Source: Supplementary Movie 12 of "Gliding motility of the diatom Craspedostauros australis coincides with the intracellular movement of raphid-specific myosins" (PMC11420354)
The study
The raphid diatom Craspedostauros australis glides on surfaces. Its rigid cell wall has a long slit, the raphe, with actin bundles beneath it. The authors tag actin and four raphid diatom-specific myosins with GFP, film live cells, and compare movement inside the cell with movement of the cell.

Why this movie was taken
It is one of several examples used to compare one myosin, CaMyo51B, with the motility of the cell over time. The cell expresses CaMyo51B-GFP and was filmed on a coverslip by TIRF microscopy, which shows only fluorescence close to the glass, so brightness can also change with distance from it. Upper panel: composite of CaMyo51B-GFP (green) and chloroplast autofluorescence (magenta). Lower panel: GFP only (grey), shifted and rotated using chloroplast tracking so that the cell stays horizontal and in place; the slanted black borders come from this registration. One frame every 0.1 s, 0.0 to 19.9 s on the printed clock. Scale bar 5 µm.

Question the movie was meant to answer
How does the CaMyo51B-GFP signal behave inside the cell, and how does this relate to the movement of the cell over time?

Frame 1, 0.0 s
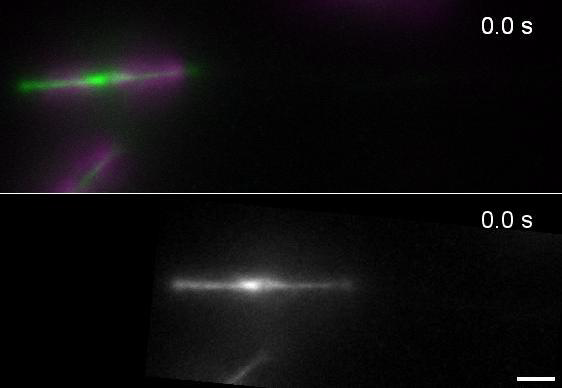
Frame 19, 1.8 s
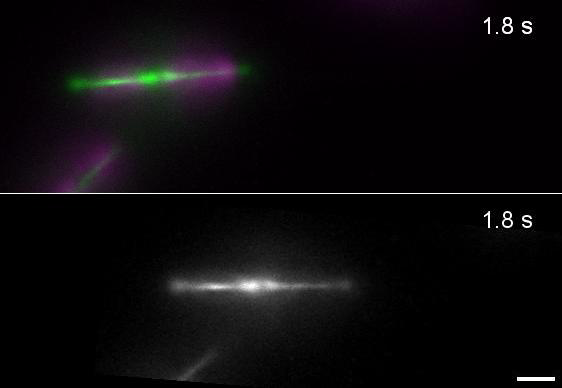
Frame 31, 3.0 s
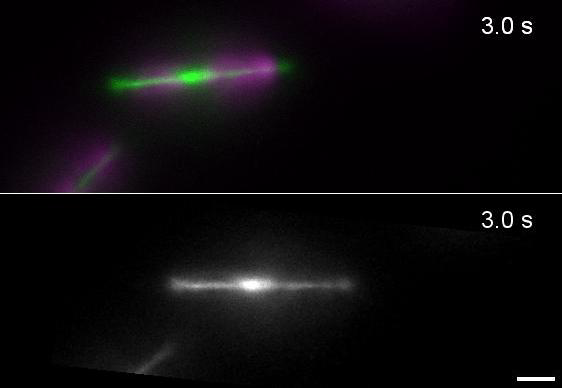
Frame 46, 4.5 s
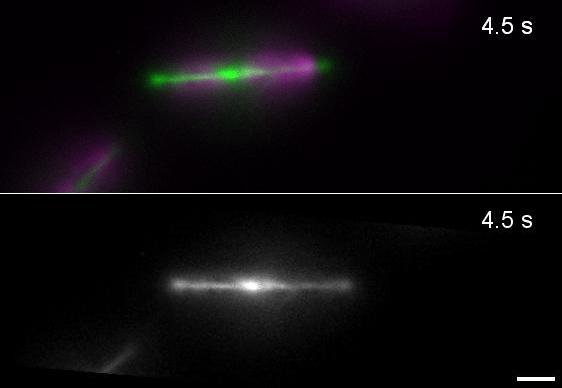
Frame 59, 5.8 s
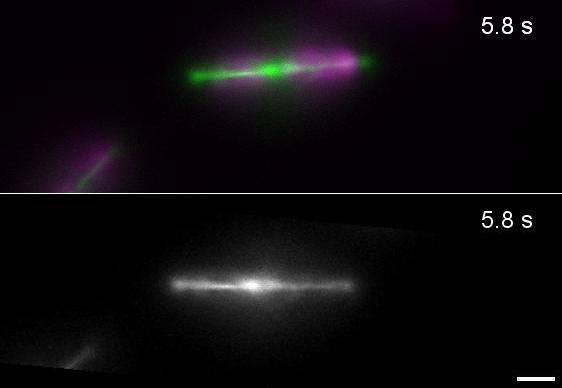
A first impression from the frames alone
CaMyo51B streams against the direction of gliding in both raphe branches, and the stream flips when the cell reverses. Seen in frames: patches move toward the rear in both halves from 0 to about 10 s, and the opposite way after the cell turns at 11.6-11.9 s. The mid-cell pool stays put. Established: the adhesion-motility model predicts rearward motor movement. Inference: CaMyo51B takes part in force production. The movie alone cannot exclude passive dragging, in which strands fixed to the glass (perhaps pulled by another myosin) carry CaMyo51B along. One cell with one reversal is the limit.

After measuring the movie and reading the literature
Diatom motor protein streams backward, flips at reversal
In gliding diatoms, spots of the motor protein CaMyo51B run toward the rear (4 of 4 cells) and swapped direction in the one cell seen turning round, as the authors report; the spots also ran faster in the front half than in the rear half in 19 of 21 time windows, which I did not find described in print.

What cannot be settled here comes first. No motor-dead mutant, knockout or two-colour film exists among these movies, so force production by CaMyo51B is untested, and the reversal was seen in one cell.

Inside the gliding diatom, CaMyo51B-GFP forms spots that travel along the raphe toward whichever end is at the back. The first reader saw this correctly. From 0.5 to 9.2 s every position streams rearward, well above a time-shuffled null. The cell turns at 11.2 s, slightly earlier than stated. Afterwards the stream runs the other way, clearly in the middle and new trailing half; the new leading half is weak, and its outer tip is unresolved. The mid-cell pool stays put while streaks cross it.

Rearward streaming appears in 4 of 4 gliding CaMyo51B cells; 2 of 2 stationary phases lack a fast stream; GFP-actin barely moves in 2 of 2 controls, at most 1.3 µm/s. An independent registration agrees in the main, except at the tips.

None of this is new. Fig. 5c of the source paper plots this very movie, and the text states both the opposite direction and the flip. The force reading is also the authors'.

The dragging worry can be partly tested. Strands fixed rigidly to the glass would carry spots at the cell's speed. Leading spots exceed it in 22 of 22 windows with a rearward peak, so rigid dragging fails there. Trailing spots lie around it, below in 12 and above in 10 of 22, so it remains possible there. Hauling by another myosin is not excluded.

This exposes something I did not find described. The leading half was faster in 19 of 21 windows (20 with a finer filter), median 5.9 against 2.0 µm/s, in 4 of 4 cells; two of 23 windows lacked a rearward peak in one half, and both standard-filter exceptions are in the slow cell of Movie 11. In the one reversal the fast half changed ends, on weak signal. Streaks bend from fast to slow, also in the printed kymographs, yet the text says 'nearly constant' and 'uniform'. The authors measured halves separately but pooled them. The nearest later paper concerns contact switching in the same species; the passages read give no myosin speeds along the cell.

Greater load at the rear is one possible cause, untested. Against it, my trailing values lie below the published range, so slow blobs or depth selection may bias them. The original finding scores low for novelty; the front-rear difference deserves a check in the authors' data.

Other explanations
1) Registration artefact. A rigid shift or rotation moves all positions equally, so it cannot give 9.5 and 3.3 µm/s in the same frames; independent registration agrees in the main; actin is near zero, though up to 1.3 µm/s rearward at one position of Movie 1. Under 3%.
2) TIRF depth, focus or interference flicker. Fits the step near frame 121, not diagonal streaks whose sign follows the cell. Under 5% for the stream; it may bias which spots are seen in each half.
3) Passive dragging by strands fixed rigidly to the glass. Predicts cell speed everywhere. The leading half exceeds cell speed in 22 of 22 windows with a rearward peak (1.8-3.0-fold per movie), against it there; trailing values lie on both sides of cell speed, so it stays possible there. About 7% as a full account.
4) CaMyo51B carried on a complex pulled by another myosin. Not tested, not excluded. About 25%.
5) For the front-rear difference: slow coarse blobs hiding fast streaks in the rear, or depth selection. A finer filter kept it (20 of 21) and streaks bend continuously, but published half-cell values for CaMyo51B all exceed cell speed, unlike mine. About 30%.

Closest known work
PMC11420354 (source, opened): same movie, same claim, same plot. Left over: it does not compare leading with trailing speed, and all its CaMyo51B values exceed cell speed, whereas 12 of my 22 rearward trailing windows fall below it and 10 above.
PMC13056149 (PNAS 2026, same species, passages opened): nearest later paper. Contact imaging and modelling show switching between one- and two-raphe-branch gliding; traction can be lost in the leading or the trailing branch; such switches often accompany reversals. It cites the source for same-direction myosin in both branches. No myosin speed profile along the cell in the passages read.
PMC11962607 (PNAS 2025, passages opened): whole-cell gliding and raphe shape; cites the source; no intracellular imaging in the passages read.
PMC10547550 (abstract opening only): gliding and force in non-photosynthetic diatoms.

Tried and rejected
A first per-frame correlation estimator gave wide intervals in short windows and implausible 14-17 µm/s peaks around the turn; replaced by slant-stack semblance checked on synthetic tracks and shuffled rows. The shuffled null was run on Movie 12 only. A claim that trailing spots are stationary on the glass was dropped: trailing speed is below cell speed in 12 of 22 windows and above in 10. A lag between stream flip and cell turn is not claimed (1.2 s windows, weak signal). Brightness was not used as motor density because of the step near frame 121. Cell speeds in Movies 4, 10 and 11 are my chloroplast centroids, approximate. CaMyo51A, C and D movies were not opened (limit of five), so isoform specificity rests on the paper.

